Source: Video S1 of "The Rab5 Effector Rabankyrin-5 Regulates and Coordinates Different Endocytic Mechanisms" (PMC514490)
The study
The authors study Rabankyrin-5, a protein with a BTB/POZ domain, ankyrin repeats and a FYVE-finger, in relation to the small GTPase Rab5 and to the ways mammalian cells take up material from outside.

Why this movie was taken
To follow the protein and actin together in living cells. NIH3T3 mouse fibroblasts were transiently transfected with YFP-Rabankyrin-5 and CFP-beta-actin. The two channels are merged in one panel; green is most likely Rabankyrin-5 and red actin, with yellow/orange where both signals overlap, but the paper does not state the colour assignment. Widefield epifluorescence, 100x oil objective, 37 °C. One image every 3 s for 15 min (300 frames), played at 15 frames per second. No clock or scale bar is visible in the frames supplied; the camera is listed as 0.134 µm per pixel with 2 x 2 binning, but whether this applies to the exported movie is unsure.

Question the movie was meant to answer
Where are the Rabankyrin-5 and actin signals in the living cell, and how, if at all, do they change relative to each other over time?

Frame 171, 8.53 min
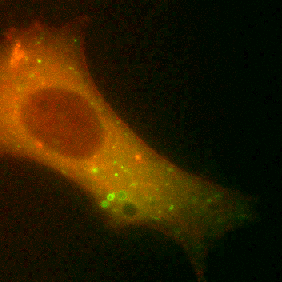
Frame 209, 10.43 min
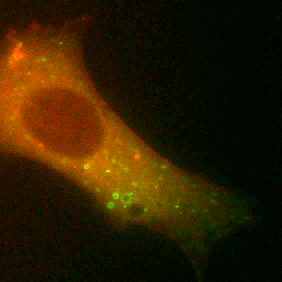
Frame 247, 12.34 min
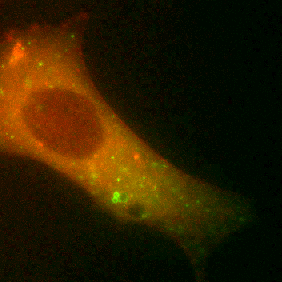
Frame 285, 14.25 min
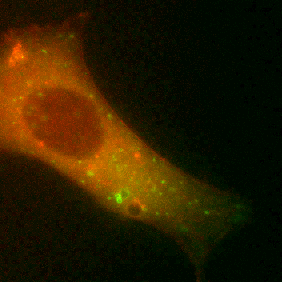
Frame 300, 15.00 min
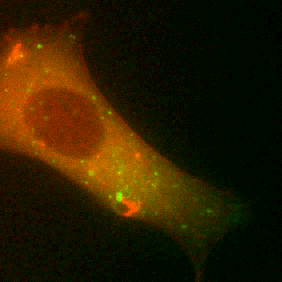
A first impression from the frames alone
An old, uncoated vacuole gains a one-sided actin burst without regaining Rabankyrin-5, and shifts and narrows. Frames: the lumen has had no Rabankyrin-5 rim since about 5.8 min. From about 13.3 min actin patches appear at its edge, a thin rim surrounds it by 14.25 min, and by 15.00 min a dense branching crescent occupies part of its former place while the lumen is narrower and displaced toward the nuclear side. Rabankyrin-5 forms no clear rim. Established: transient actin coats ('flashes') occur on some phagosomes, Arp2/3 actin can propel endosomes, and actin can compress large vacuoles that have fused with the surface. Inference: this may be a second, Rab5-independent actin phase on a mature macropinosome, either propulsion, compression or the start of regurgitation to the surface. A new surface ruffle indenting or covering the vacuole is the main ordinary explanation, and the movie ends before the outcome.

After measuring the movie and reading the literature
Old vacuole gets a one-sided actin burst
In the one cell filmed, one large fluid-filled vacuole that had lost its Rabankyrin-5 coat about eight minutes earlier gained a thick actin crescent on one side, then became smaller and slid away from the actin; the source paper already reports this and reads it as apparent spitting-out of the vacuole by an actin comet tail.

What could not be tested comes first. This is one vacuole in one cell, widefield, without z-stacks, a luminal dye, a membrane marker, Rab5 or an inhibitor, and the movie stops during the event. Pushing, fusion with the surface and independence from Rab5 are therefore inferences or untested.

The observation itself is correct. The large flank vacuole carries a bright Rabankyrin-5 rim at frames 70-86 and has lost it by about frame 104, 5.2 min. It stays bare for about 8 min. From frames 262-268 sustained actin appears along its outline and becomes a thick crescent on its right side. The bright area reaches 363 pixels, whereas 809 windows elsewhere in the cell never exceed 15. None of about three neighbouring coated vacuoles gains a crescent (by eye). In the last minute the lumen slides about 12 pixels away from the actin, while nucleus, cell edge and neighbouring vacuoles move one pixel or less. Actin leads at every threshold, but by 6 to 84 s depending on the choice; 60 s is typical for weak actin against clear movement.

Some measurements weaken the reading. The vacuole had already wandered about 5 pixels without detected actin. The fall in red area, 97 to 43 pixels, is partly actin lying over the lumen; green widths give roughly 40%. A smaller outline could also be movement in depth. Green puncta sit on the right edge, and the green rim ratio rises slightly late, probably because the lumen shrinks.

The best explanation is one-sided actin on or beside an old macropinosome, pushing or squeezing it (about 70%). A ruffle at another depth is the main rival (about 25%).

It is not new. The paper states that some vesicles shed Rabankyrin-5 and "seemed to regurgitate back to the plasma membrane via an actin comet-tail", uses this movie for that point in the Discussion, and marks the same vacuole in Figure 4E. This check adds numbers, and the caution that regurgitation is not visible as an endpoint.

The nearest other paper opened, on Phafin2, found that macropinosomes collapsed only before acquiring a FYVE marker. This vacuole changed after a FYVE protein had come and gone, but one event without a fusion readout is only a lead.

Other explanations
1. A new surface ruffle above or below that indents or covers the vacuole (about 25%). For: widefield; the same flank ruffled earlier; the last frames show ruffle-like arms. Against: actin first traces the lumen outline, no lamella projects at frames 265-300, and the lumen moves in the green channel as well as being covered. Cannot be excluded without z.

2. Vacuole already open to the surface, with post-fusion actin-coat compression (a subtype of the leading reading). For: coat thickens while the lumen gets smaller. Against: no pore or content marker.

3. Drift, retraction or refocus (under 5%). Nucleus, edge and cluster are stable, and 809 other windows show no comparable red rise. A move of this vacuole alone in z is not excluded.

4. Bleed-through or scaling (under 3%). The red rise is local; green excess in the actin area is only about 0.13-0.34 from frame 263.

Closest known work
PMC514490 (source, opened): same vacuole, same sequence, same interpretation. Left as new: only the numbers (lead, displacement against references, smaller outline).

PMC8590015 (opened in passages), nearest other paper: macropinosomes in actin coats collapse and recede to the plasma membrane. Differs: there collapse came before 2xFYVE recruitment and virtually all vesicles that gained 2xFYVE were stable; this vacuole had carried a FYVE protein and changed about 8 min after losing it.

PMC2920849 (opened in passages): repeated actin flashes on macrophage phagosomes; cages, not a one-sided tail.

PMC6023832 (abstract and key points only): F-actin envelops endocytic vacuoles, which can fuse with the plasma membrane, in pancreatic acinar cells.

PMC4359923, PMC6700138 (not opened, abstracts): compression of actin coats on fused secretory vesicles.

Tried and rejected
- Drift or retraction: rejected with three references.
- Duplicate frames: none.
- Displacement before actin: rejected at all thresholds, though the lead is threshold-dependent.
- General red rise: rejected with 809 overlapping control windows, maximum 15 px against 351-363 px.
- Return of a full rim: none seen. Against this, green rim/surround climbs from 0.64 (frame 264) to 0.82 (296); likely because the lumen shrinks inside a fixed ring, but some patchy protein is possible.
- Shrinkage from red area alone: replaced by green widths, which give a smaller effect.
- Actin is not strictly absent earlier: 1-3 px at 255-257, and at the loosest threshold (0.25) up to 58 px in frames 201-231, so that threshold is not clean.
- Green segmentation at frames 204-265 merged with the dark cell edge (long axis up to 22 px).
- First rim measurement crashed, redone.

